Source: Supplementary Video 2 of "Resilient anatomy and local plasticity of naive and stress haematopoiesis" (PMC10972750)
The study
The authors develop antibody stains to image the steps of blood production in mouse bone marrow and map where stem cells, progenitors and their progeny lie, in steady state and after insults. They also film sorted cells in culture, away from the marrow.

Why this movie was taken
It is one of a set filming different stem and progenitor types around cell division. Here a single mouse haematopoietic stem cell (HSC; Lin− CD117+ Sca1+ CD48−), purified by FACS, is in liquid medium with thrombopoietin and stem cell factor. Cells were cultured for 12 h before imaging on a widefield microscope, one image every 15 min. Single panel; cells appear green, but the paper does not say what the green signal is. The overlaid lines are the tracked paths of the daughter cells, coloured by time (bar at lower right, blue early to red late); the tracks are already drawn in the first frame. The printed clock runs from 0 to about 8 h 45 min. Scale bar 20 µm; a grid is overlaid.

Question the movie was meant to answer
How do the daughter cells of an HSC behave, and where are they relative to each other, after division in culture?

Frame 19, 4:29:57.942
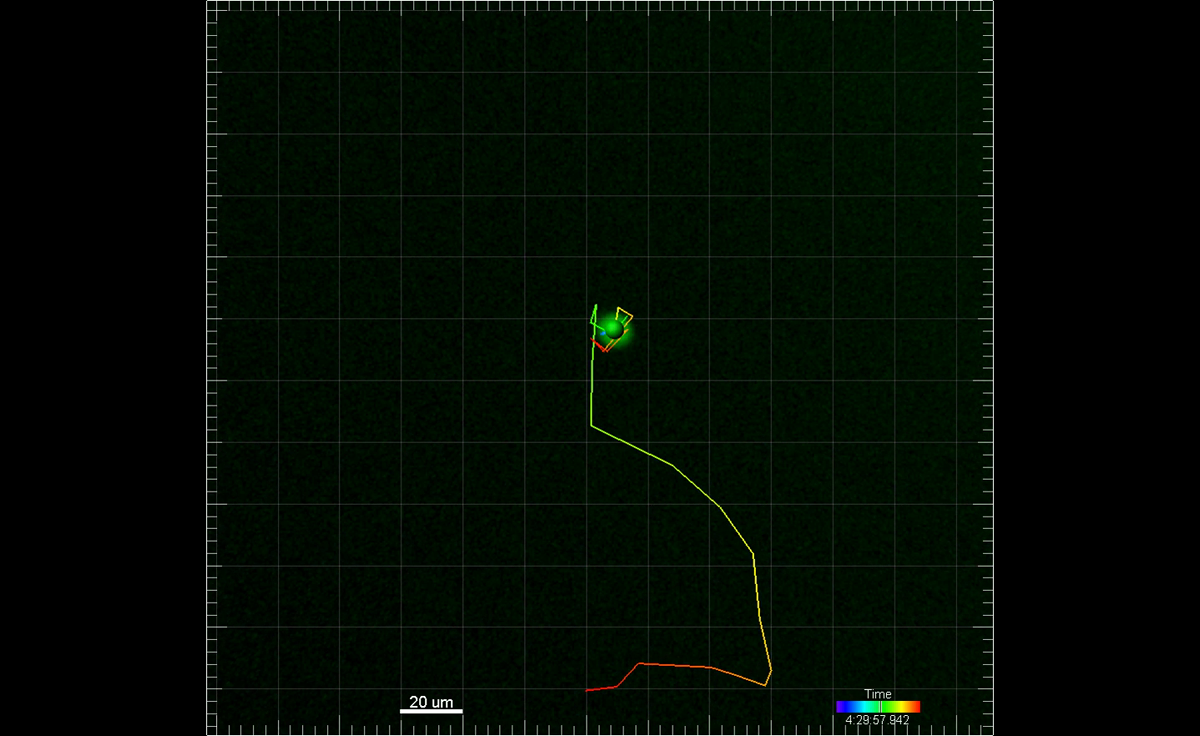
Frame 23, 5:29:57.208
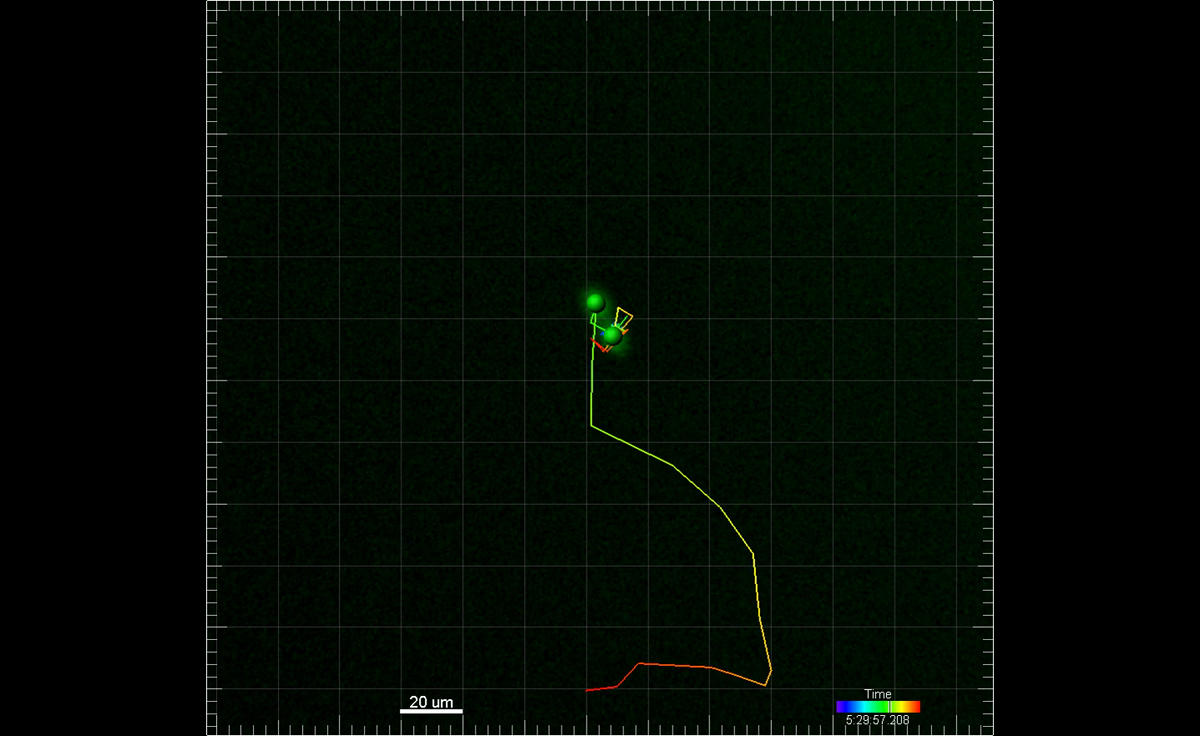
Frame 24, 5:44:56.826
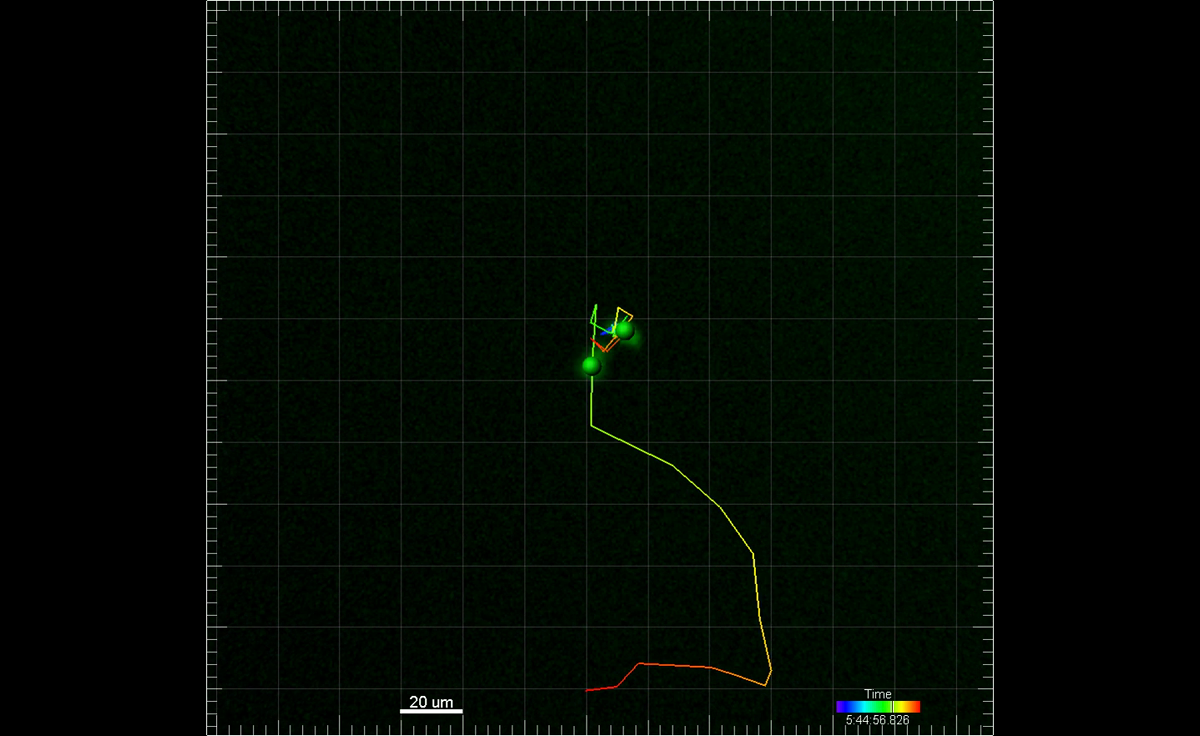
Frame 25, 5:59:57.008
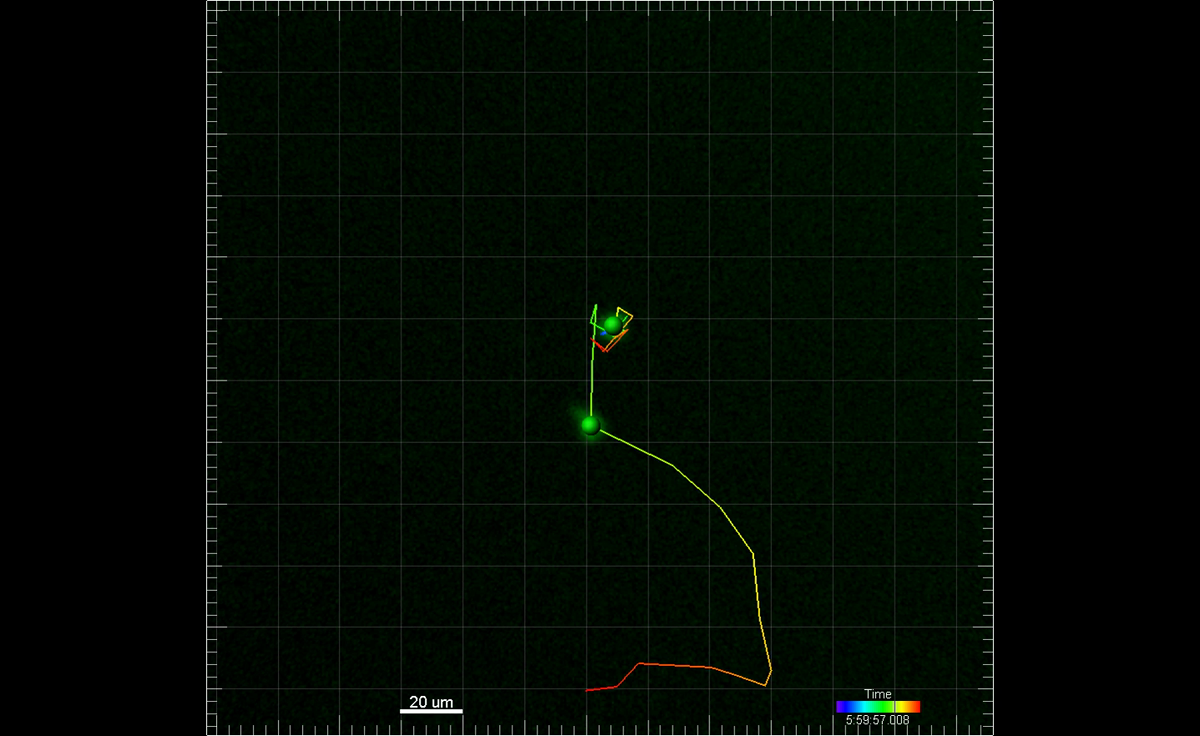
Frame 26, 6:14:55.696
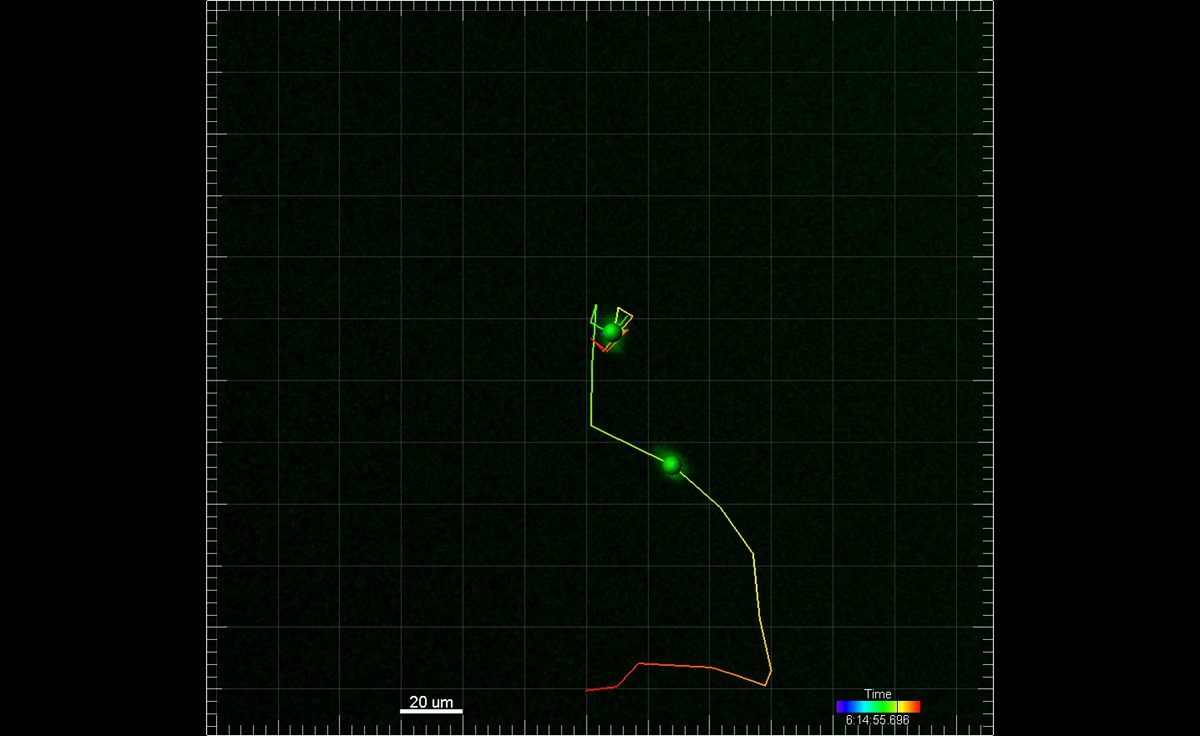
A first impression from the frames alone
The sisters may spiral round each other for about 45 min, and the drawn tracks may swap their identities at 5:45. Seen: centre-to-centre distance is about 8, 9, 12 and 16 µm in frames 21-24, and the joining line turns about 50° in each of the first two intervals. As tracked, one daughter then jumps about 20 µm past her sister and the rotation reverses by about 110°. With identities swapped, both move about 12-13 µm and the line turns another 70° or so in the same sense. Total distance is about equal, but the sum of squared steps is lower with the swap. Inference: the swap gives a smooth outward spiral, as expected of a pair pivoting on a midbody bridge or on mutual contact before release. The daughter that stayed in the mother's place would then be the one that emigrates, changing any reading of which cell 'leaves home'. Against this, the lower cell in frame 24 seems to have the weaker glow, as the upper cell does by eye in frame 23, which supports the drawn track.

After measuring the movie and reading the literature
Which newborn stem cell left home is unclear
In the one stem cell division filmed here, images 15 minutes apart cannot show which of the two newborn sisters moved away, and the apparent spiral between them is no more than chance would give.

The tests that would decide this could not be run: faster filming, unmarked pixels of frame 23, a midbody label, more HSC divisions. Everything below concerns one division.

After this HSC divides, the sisters sit 8-9 um apart for two images, part to about 12 and 16 um, and then one leaves. The first reader's geometry is correct. The line joining them turns -49, -52 and -69 degrees if the last link is swapped; the drawn track instead needs one cell to move 20.4 um past a sister that moves 4.2 um. This is the only 1 of 4 links where the undrawn pairing has the smaller sum of squared steps (305 v 435 um2).

What follows is weak. An axis between two unlabelled cells is known only modulo 180 degrees, and three turns of one sign come up in 25% of simulated independent walkers and 7 of 27 triples in the GP pair, which stays together for hours. In the first three measured intervals after division, 0 of 3 other pairs (MPP, GP, MDP) turn consistently, though all show such runs later. The HSC pair itself turns back in the next interval (+30). A spiral is not established; nor is it excluded.

Which daughter emigrated depends on the motion model. Equal mobility favours the swap about 2:1; each cell's own later mobility favours the drawn track about 10:1.

The raw signal leans to the swap without settling it. Opaque spheres hide the cell bodies, leaving only halos. The later traveller has the brighter halo in 9 of 12 secure frames, and before the doubtful link the brighter cell in frames 22 and 23 is the one drawn as the stayer. Halo extent says the same, with overlapping ranges under matched masks. Against this, the stayer is brighter in frame 24 and the order flips at 24-25, where identity is secure, so the halo is not a stable label. Supplementary Fig. 3a appears to show this division without markers. At 1 h the lower cell's tail points to where the lower sister had been, but tails do not reliably trail in later frames, and this tail also points at the sister. The 0.75 h image is missing. I rate drawn track and swap equal.

The paper's distance plots do not depend on identity (Fig. 3m,n), so its conclusion that HSC offspring move apart is untouched. I found no claim there about which daughter leaves. Identity swaps in tracking motile blood cells are a known problem (PMC11809811), as are polarised, uropod-bearing progenitors (PMC5531424). What remains is a caveat about one link of one track.

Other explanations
(1) Drawn track right, one sister passing the other by about 20 um: 0.5. For: 20.4 um matches that cell's next steps (19.5, 29.6, 20.9 um), and the stayer keeps its low mobility; halo brightness order is continuous across 23-24 (stayer 63k to 45k, traveller 34k to 34k); a lower-right lobe is seen on the retained cell in 22-24. Against: the move reverses its 22-23 step, and everything listed for (2). 
(2) Identity swap at 5:45: 0.5. For: lower sum of squares. The later traveller has the brighter halo in 9 of 12 secure frames (25-36), and the right/lower cell, not the drawn traveller, is brighter in 2 of 3 early frames (22, 23; not 21: 35k v 38k). Halo extent away from the sister gave traveller above stayer in 12 of 12 secure frames and a wide right/lower cell in 3 of 3 early frames; with matched masks the traveller median stays higher in 6 of 6 comparisons, but ranges overlap. In the unmarked 1 h image the lower cell's tail points up-right, toward where the lower sister had been. Against: at frame 24 the stayer's halo is the brighter (45k v 34k) and extent is equal, then order flips at the secure 24-25 link, so halo is not a stable label; tail direction does not predict travel in frames 25-36 and trails in only one of the two later unmarked panels for the traveller. 
(3) Pivoting on a midbody bridge or mutual contact: about 0.1, as an addition to (2). For: facing glow in frame 23 (301 and 118 deg; sister directions 297 and 117). Against: overlapping halos would give the same; no midbody label; a dark gap by 1 h. 
(4) Stage drift or splice: unlikely; one cell stays within a few um while the other moves.

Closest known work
Nearest for the sighting: PMC10972750 (opened), same division and trajectories; it reports separation but not rotation or a possible swap. Nearest for the problem: PMC11809811 (opened), identity errors in tracking highly motile T lymphocytes, where a single swap affects inference about fate; other cell type, method paper. PMC5531424 (opened): human CD34+ cells, polarised motile forms with uropods, switching of form, sisters sometimes differing right after division; no sister rotation in passages read. PMC10553821 (abstract only): rapid dispersal of newborn mesenchymal cells. PMC5702049 (abstract only): sister separation in intestinal organoids. Nothing on HSC sister rotation surfaced in six searches. What is left as new: only that one link of this published track is ambiguous, a caveat and not a biological result.

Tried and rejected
Halo brightness as identity label: traveller brighter in 9 of 12 secure frames, but not in 26, 32, 36, nor in 24; leans to the swap, not decisive. Halo extent: clean in 12 of 12 secure frames with an arbitrary half-plane, overlapping ranges with matched masks; also leans to the swap. Tail direction as record of travel: near-random against known steps. Marker disc size: right/lower disc larger by 0.5-0.6 px in 22-23, 0.1 px smaller in 21, confounded by glow. DIC texture: not available for this movie. Gaussian step models use few steps (12 per daughter) and give opposite answers.

